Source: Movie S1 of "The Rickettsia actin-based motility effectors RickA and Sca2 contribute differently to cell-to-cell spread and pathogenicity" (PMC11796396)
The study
Rickettsia parkeri is a tick-borne bacterium that lives inside host cells. It has two surface proteins, RickA and Sca2, that each polymerize host actin to move the bacterium. The authors use transposon mutants lacking one or the other to ask what each protein does in cultured cells and in mice.

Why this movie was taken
It shows sca2::Tn bacteria, which can only use RickA for actin-based motility, in human lung epithelial A549 cells early in infection (imaging began about 5-10 min after infection). Bacteria (GFPuv) are cyan, host plasma membrane (TagRFP-t-farnesyl) magenta, and F-actin (LifeAct-3xTagBFP) gray to white. Single merged panel, spinning disc confocal, 33°C, one image every 20 s. The printed clock is read as minutes:seconds, from 23:00 to 35:00; its zero point is not stated. Scale bar 5 µm. The first frame has a drawn yellow-green line, probably the approximate boundary between cells, and an open arrowhead whose target is not stated.

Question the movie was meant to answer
How do bacteria with only RickA behave inside host cells and near the border between neighbouring cells?

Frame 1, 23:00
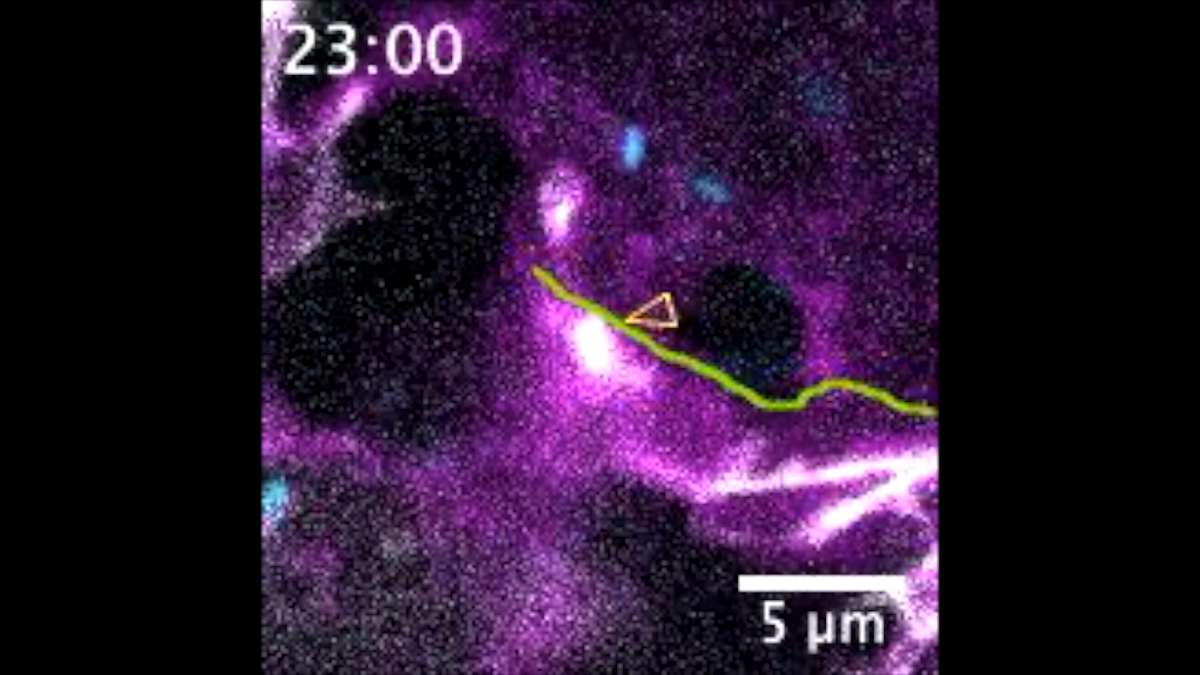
Rickettsia parkeri lives free in host cytosol and moves by making the cell's actin push it. In earlier work, RickA, which resembles host WASP-family proteins, activates the Arp2/3 complex to build branched, usually short and curved tails soon after invasion. Sca2, which acts like a formin, builds the long tails seen later. These sca2::Tn bacteria have only RickA, so any actin-based motility here should depend on it. The A549 cells report F-actin through LifeAct and membrane through farnesylated TagRFP-t, so the test is whether such bacteria move, reach the border, and deform or cross it.

At this moment a few rods, each a little over 1 µm long, are scattered rather than gathered at the border. Two lie about 4-5 µm from the drawn boundary in the upper cell, with a fainter one farther off, probably partly out of focus, and another lies at the far left. None has a clear actin tail, though a single frame cannot show whether they are moving. Host F-actin is instead concentrated in thick bundles in the lower cell and in two membrane-rich patches flanking the boundary. These patches could be ruffles or junctional actin; no bacterium is evident in them. The dark, label-poor areas may be vacuoles, nuclei or gaps between cells.

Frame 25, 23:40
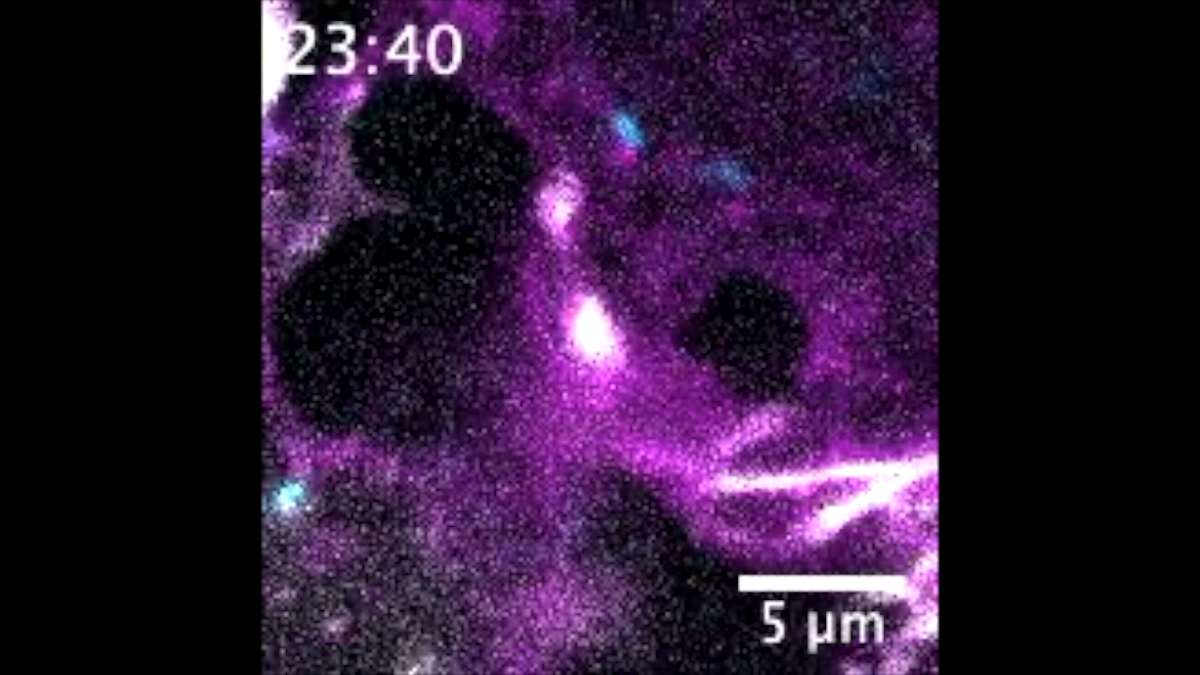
The RickA-only bacteria shift and turn in the host cytosol but make no directed run toward the border. The two nearer rods each move only about 0.5-0.7 µm in 40 s, in different directions and slightly away from the neighbouring cell; one also tilts. The fainter, out-of-focus rod moves about 1.5 µm, also away. The divergent paths argue against simple drift of the whole field, but such small steps could come from cytoplasmic flow or jostling as easily as from weak RickA-Arp2/3 pushing. No rod trails a clear F-actin tail. A membrane-rich spot appears at one pole of the tilting rod, too briefly so far to interpret.

The host is more visibly active: the dark compartment beside the border deforms within 20 s. At roughly 3 µm across and this pliable, it is probably a vacuole or intercellular gap rather than a nucleus. A short membrane-rich band sharpens between it and the actin bundles, while the bright patches flanking the border stay put, suggesting persistent actin structures.

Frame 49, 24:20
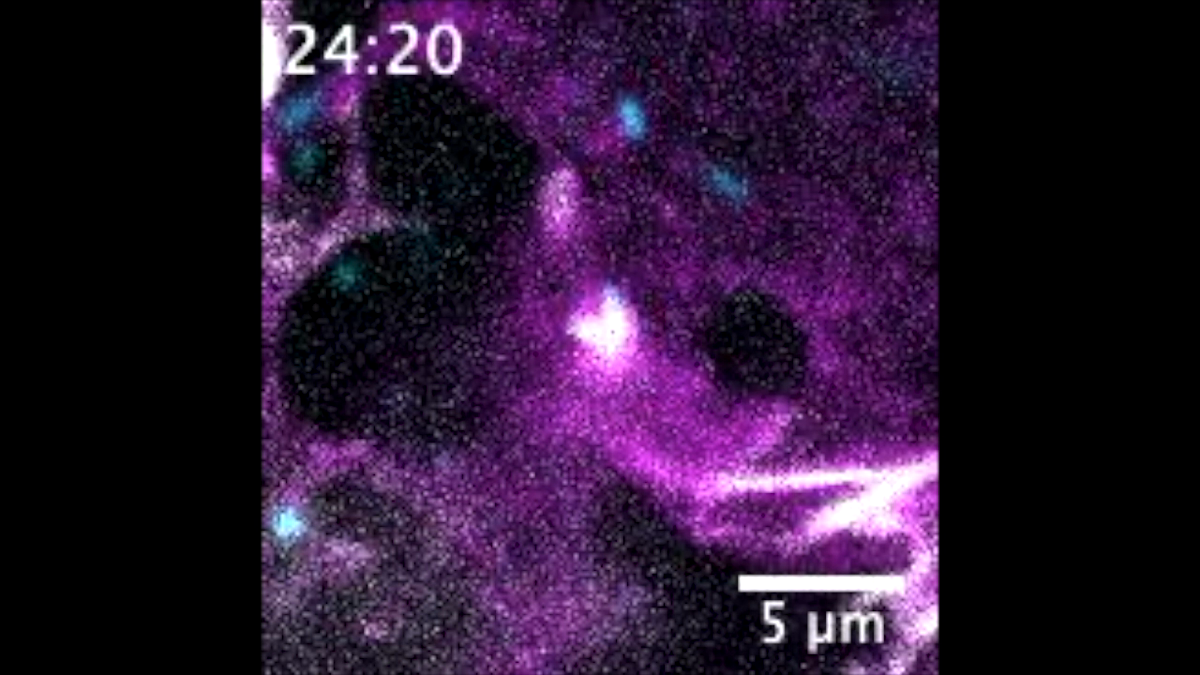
The actin-rich patch beside the border now appears to be associated with a bacterium. It rounds up by 24:00, then becomes two-lobed at 24:20, as a small GFP signal appears at its edge on the upper-cell side. A RickA-only rod may be recruiting Arp2/3-built actin and beginning to emerge, or it may have entered the focal plane next to a host ruffle or junctional patch. One frame cannot separate these, and no tail is resolved. My earlier reading of a persistent, bacterium-free patch is therefore less secure. The other flanking patch loses signal, so these actin structures probably turn over.

The two nearer rods shift only about 0.4 µm and still lack tails; the membrane-rich spot no longer caps the tilting one. Faint, diffuse GFP signals appear in and beside the large dark areas, possibly bacteria out of focus in fluid-filled gaps or vacuoles. The smaller compartment loses its pointed edge and rounds up, as a pliable vacuole or gap would.

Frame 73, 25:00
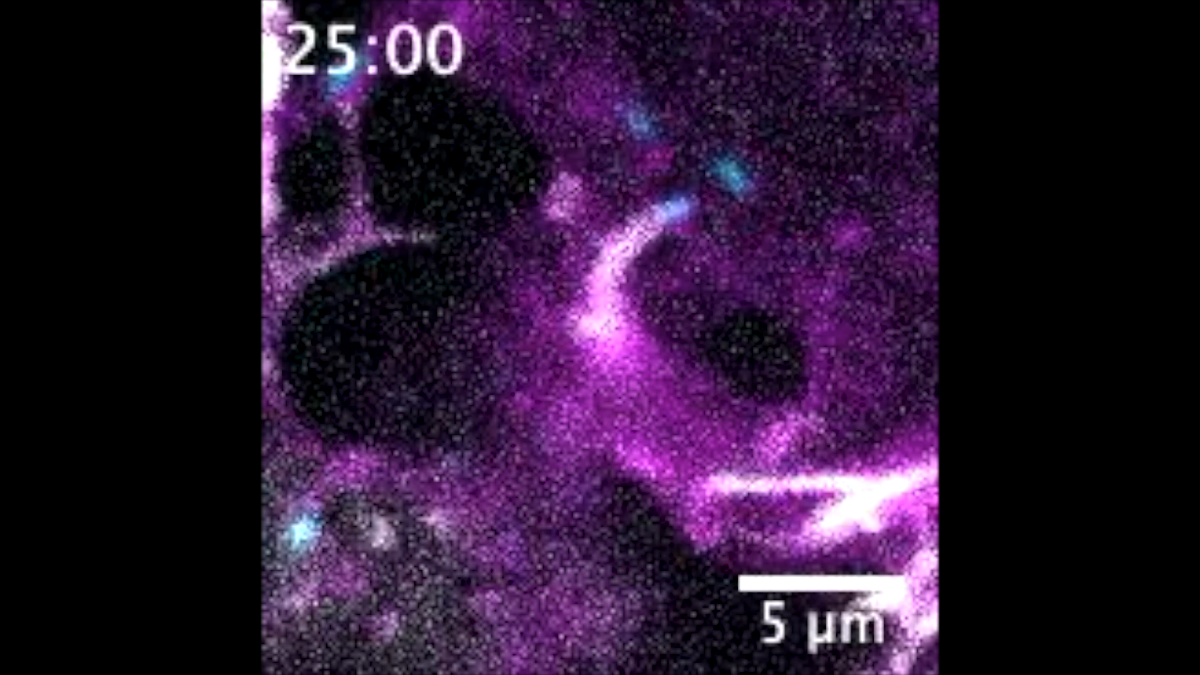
A RickA-only bacterium now makes a directed run, pushed by actin assembling behind it. The rod leaves the actin-rich patch beside the border and travels about 1.9 µm, then 1.6 µm, in successive 20 s steps, roughly 5 µm/min, curving into the territory of the upper cell. The patch stays in place as the base of a curved tail about 4 µm long, as expected if new filaments are added at the bacterial pole while older actin stays behind. This favours the emerging-rod reading of the last note. Without Sca2, RickA-activated Arp2/3 is the likely motor, and the curvature fits earlier descriptions of RickA motility.

The tail is also rich in the farnesylated membrane marker, and some of that signal overlaps the rod. The bacterium may therefore be pushing a membrane-covered protrusion from the border into the neighbour, but no continuous envelope is resolved, so a tail running beneath or beside membrane remains possible. The base dims, probably through actin turnover. The two nearby rods remain tailless and barely move, so RickA alone does not drive all bacteria at once.

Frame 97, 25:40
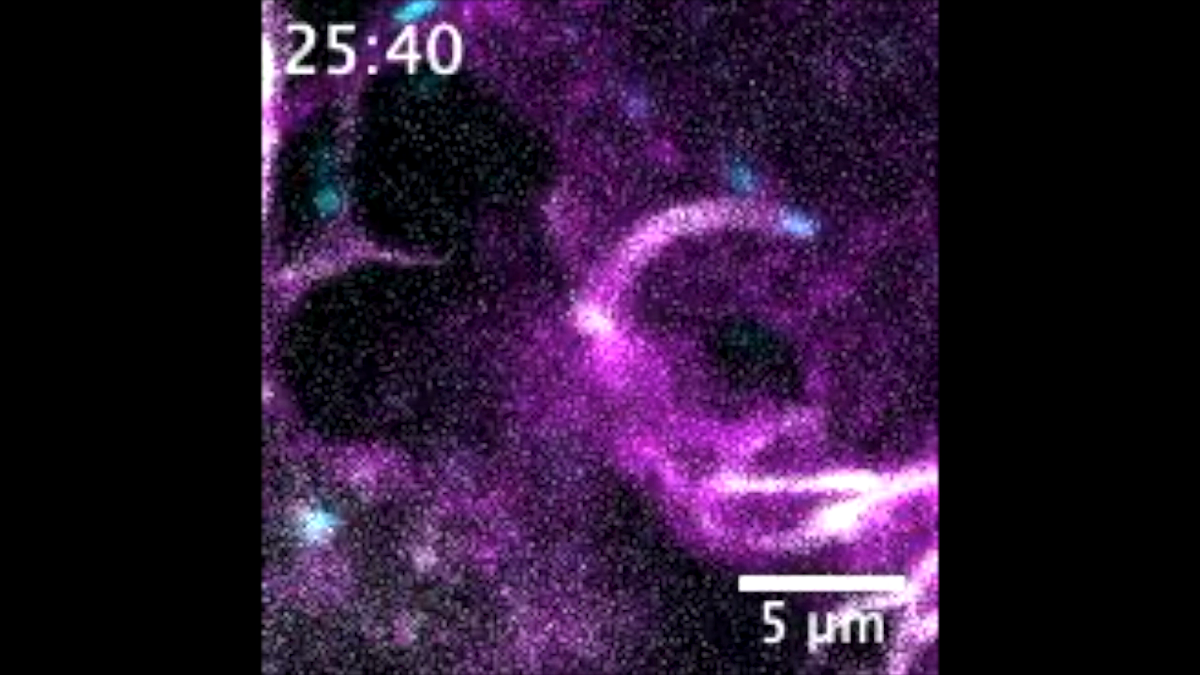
The RickA-only bacterium sustains its run, covering about 2.3 µm and then 1.5 µm in successive 20 s steps while turning steadily the same way. Its trail now arcs about 7 µm from the anchored base, long for RickA motility, whose tails are usually described as short.

F-actin fades along the older stretch near the base while the farnesylated membrane marker remains, so filaments are probably disassembling inside or beside a membrane structure that outlasts them. Membrane following almost the whole path and overlapping the rod strengthens the case for a protrusion pushed from the border into the neighbour. The envelope is still unresolved, and nothing has pinched off.

The rod passes a tailless one that only shifts and tilts slightly, so the push is specific to the bacterium with actin. Another rod, at the upper left, travels about 1.5 µm per step without a visible tail; it may be floating in fluid, as the brief, faint GFP in the dark spaces also suggests.

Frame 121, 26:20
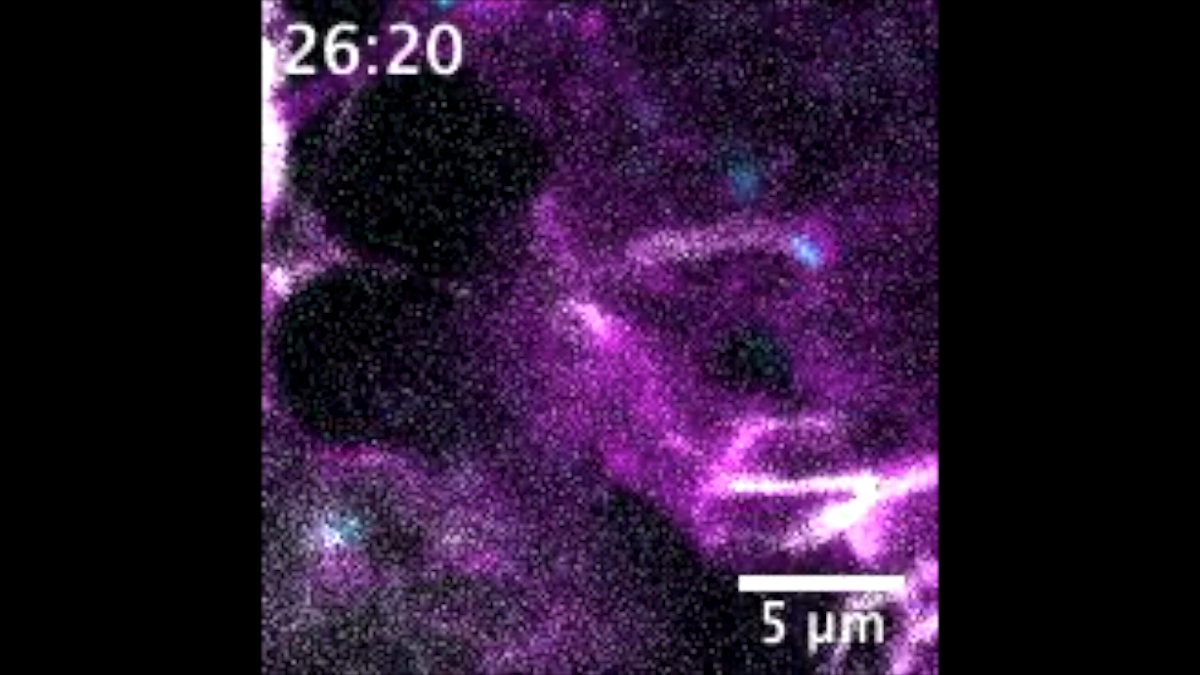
The RickA-only bacterium's run stalls and begins to reverse. It advances about 1.2 µm in the first 20 s, then is about 0.9 µm back toward the donor and to the side, more steeply tilted. RickA-Arp2/3 assembly at its pole is probably no longer outpacing resistance, perhaps from membrane tension; F-actin signal along the tail falls to roughly half its 25:40 level, though some of the tail may have left focus.

Meanwhile the tail separates from its base at the border, first by a narrow gap, then by about 2 µm. The remaining arc, about 5 µm long, dims and flattens, as a tube pulled taut between border and bacterium might, or one whose anchorage is giving way. Membrane signal now surrounds the rod's leading side, the best evidence yet for an enclosed protrusion tip. Scission from the donor cell is possible, but the neck may have thinned or left the focal plane. Because membrane signal vanishes there along with actin, my earlier suggestion that the membrane outlasts the filaments is weakened.

The neighbouring rod barely moves. GFP appears briefly within a large dark space, then disappears, consistent with a floating bacterium.

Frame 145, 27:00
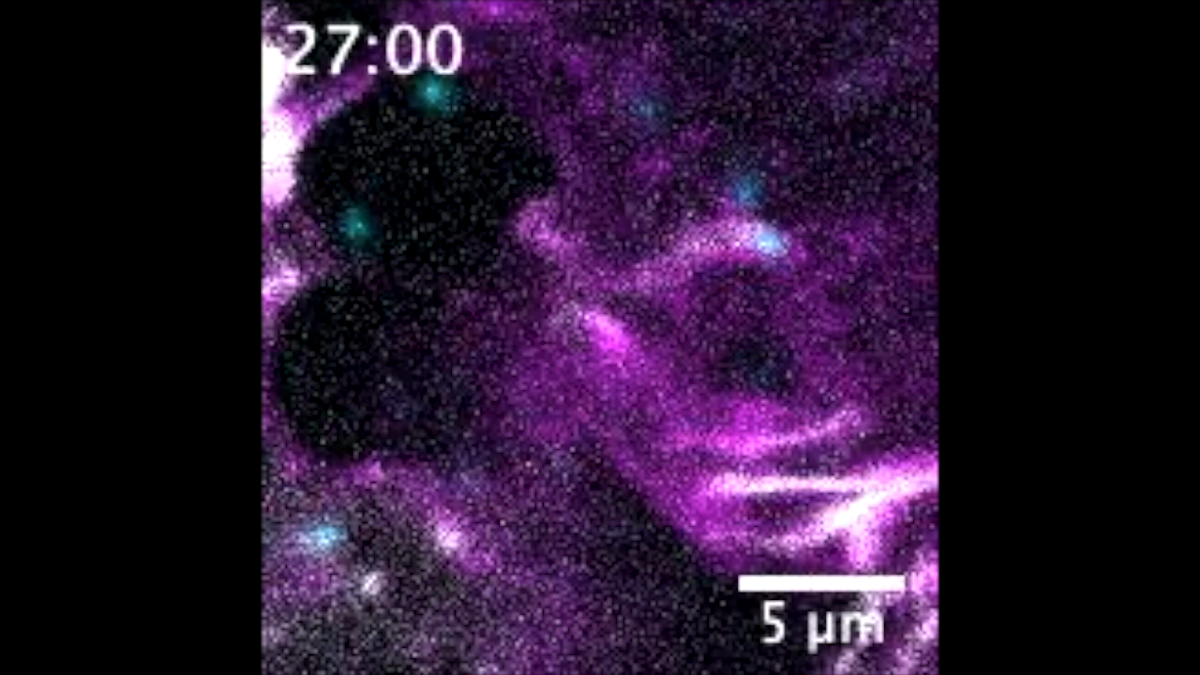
The RickA-only bacterium keeps retreating toward the border, drawn back about 0.7 µm and then 0.5 µm in successive 20 s steps while its actin-rich pole still trails toward the donor side. Arp2/3-built actin has probably stopped producing net push, letting membrane tension or tail contraction reel in a tethered protrusion. A free bacterium carried by flow remains possible, but retreat along its own tail favours a tether.

The tail again reaches nearly to its base at 26:40, and a faint strand still points there at 27:00. This weakens my earlier suggestion of scission; the neck more likely thinned or left the focal plane. The tail's far end becomes shorter and thicker next to the rod, as a slackening tube might, though fresh actin assembly could look similar.

The neighbouring tailless rod barely moves, so the retreat is not whole-field drift. GFP-positive bacteria appear at changing places within the large dark space, fitting movement through fluid rather than actin propulsion.

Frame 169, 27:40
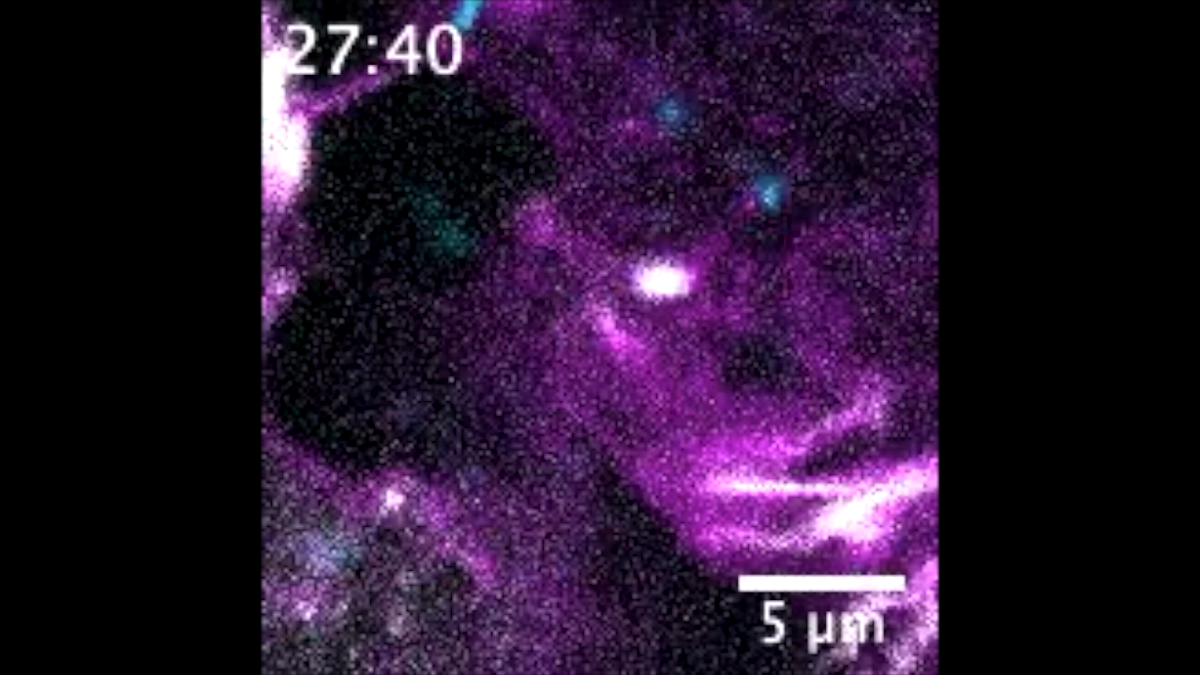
The tail collapses as the RickA-only bacterium is drawn rapidly back toward the border, turning a long protrusion into a compact one. It retreats about 2 µm in 20 s, several times faster than before, then roughly 1.4 µm more if it lies within the bright body at 27:40, where GFP can no longer be separated.

That body is under 2 µm long and intensely rich in both F-actin and farnesylated membrane. Its donor-facing end shifts about 0.6 µm toward the border while the bacterial end closes in by about 0.9 µm, as if a tensed membrane tube were shortening and crumpling around its actin. Its total F-actin signal rises by at least a quarter from 27:00, to about the level of the extended tail, so packing of existing filaments could explain much of the brightness; renewed Arp2/3 assembly or a focus change could add to it.

The body stops about 2 µm from the dimming base and about 1.5 µm on the neighbour's side of the drawn border, with no resolved neck. In Shigella, protrusions also collapse into compact, tethered bodies that either resolve into vacuoles in the neighbour or retract (PMC12165337), so collapse alone does not mean failure: a tethered protrusion and a pinched-off one both remain possible. Two neighbouring tailless rods shift about 0.7 µm the opposite way, ruling out whole-field drift.

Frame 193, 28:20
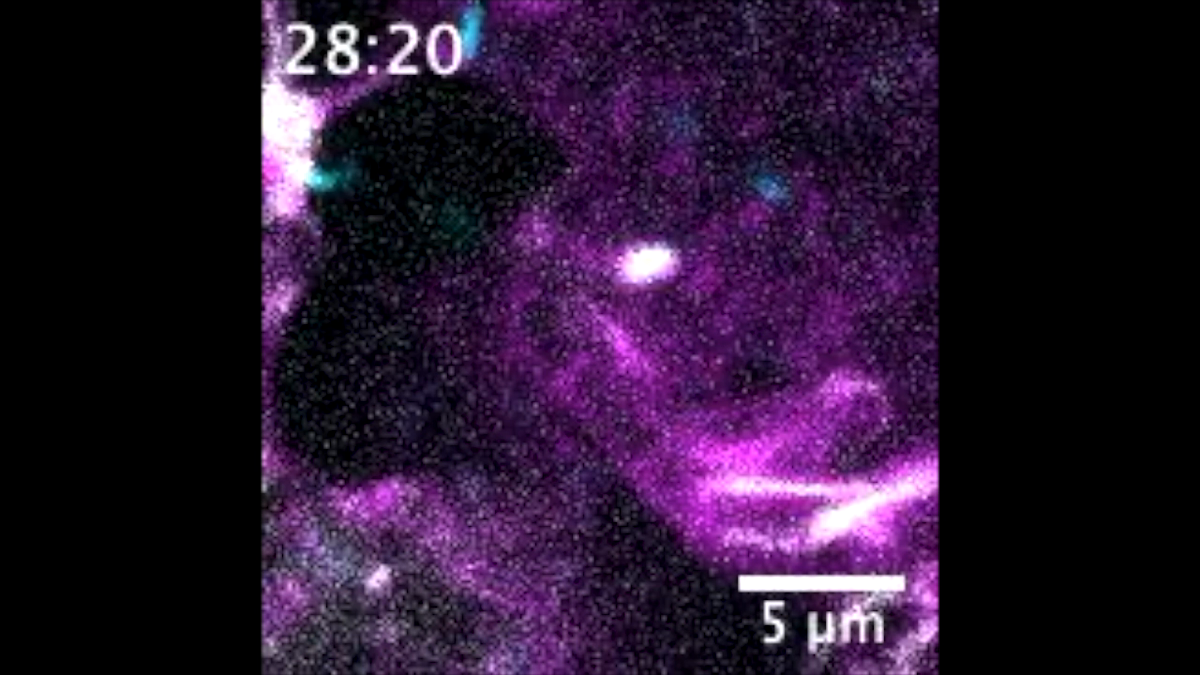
The retraction toward the border has ended, leaving the spent run as a compact body rich in F-actin and farnesylated membrane. It moves about 0.5 µm and then 0.2 µm in successive 20 s steps, sideways and no nearer the tail's old base, while its long axis tilts one way and then the other. A taut tether should keep drawing it toward the base, so the neck has probably slackened or been cut. No connection is visible, but a thin or out-of-focus neck would be missed.

The body stays intensely bright while the base persists as a mostly membrane-rich strand. Its filaments may be replenished by RickA-Arp2/3 or simply trapped in collapsed membrane. The bacterium's GFP cannot be separated within it, so its presence there is inferred.

The small dark compartment beside the border has been shrinking since about 25:00, from roughly 6 µm² to under 0.5 µm² now, as a vacuole or gap closing or passing out of focus would. The neighbouring rods barely move and remain tailless. At the far left, a bacterium in the dark space appears against an actin-rich cell edge. That edge was already bright, so the contact does not yet show actin recruitment or invasion.

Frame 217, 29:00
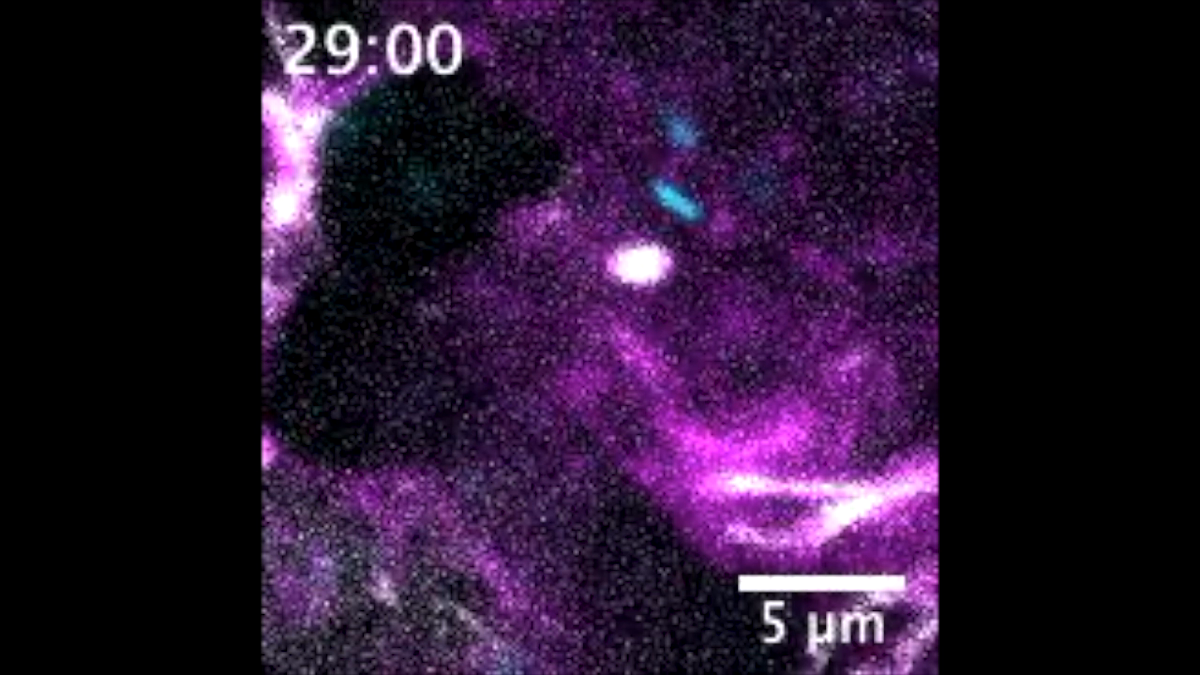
The retracted, actin- and membrane-rich body has come to rest, so this RickA-driven run has neither resumed nor withdrawn further. It creeps only about 0.3 µm in 40 s, stays intensely bright and shows no resolved neck to the fading membrane strand at its old base. A slack tether or a pinched-off protrusion both remain possible.

A tailless rod appears to cross from the edge of the dark space toward the body, covering roughly 3.4 and then 4.7 µm in successive 20 s steps, if it is the same bacterium. At 10-14 µm/min, about twice the earlier tailed run, and without F-actin behind it, it is more likely carried by fluid over the cell surface than propelled by RickA. Some bacteria I placed in cytosol may therefore be extracellular. The two rods near it hold position, one fading as it probably leaves focus.

In the dark space several bacteria appear, then nearly vanish, which favours a fluid-filled gap. The one touching the actin-rich edge is no longer seen there, so no stable attachment is evident.

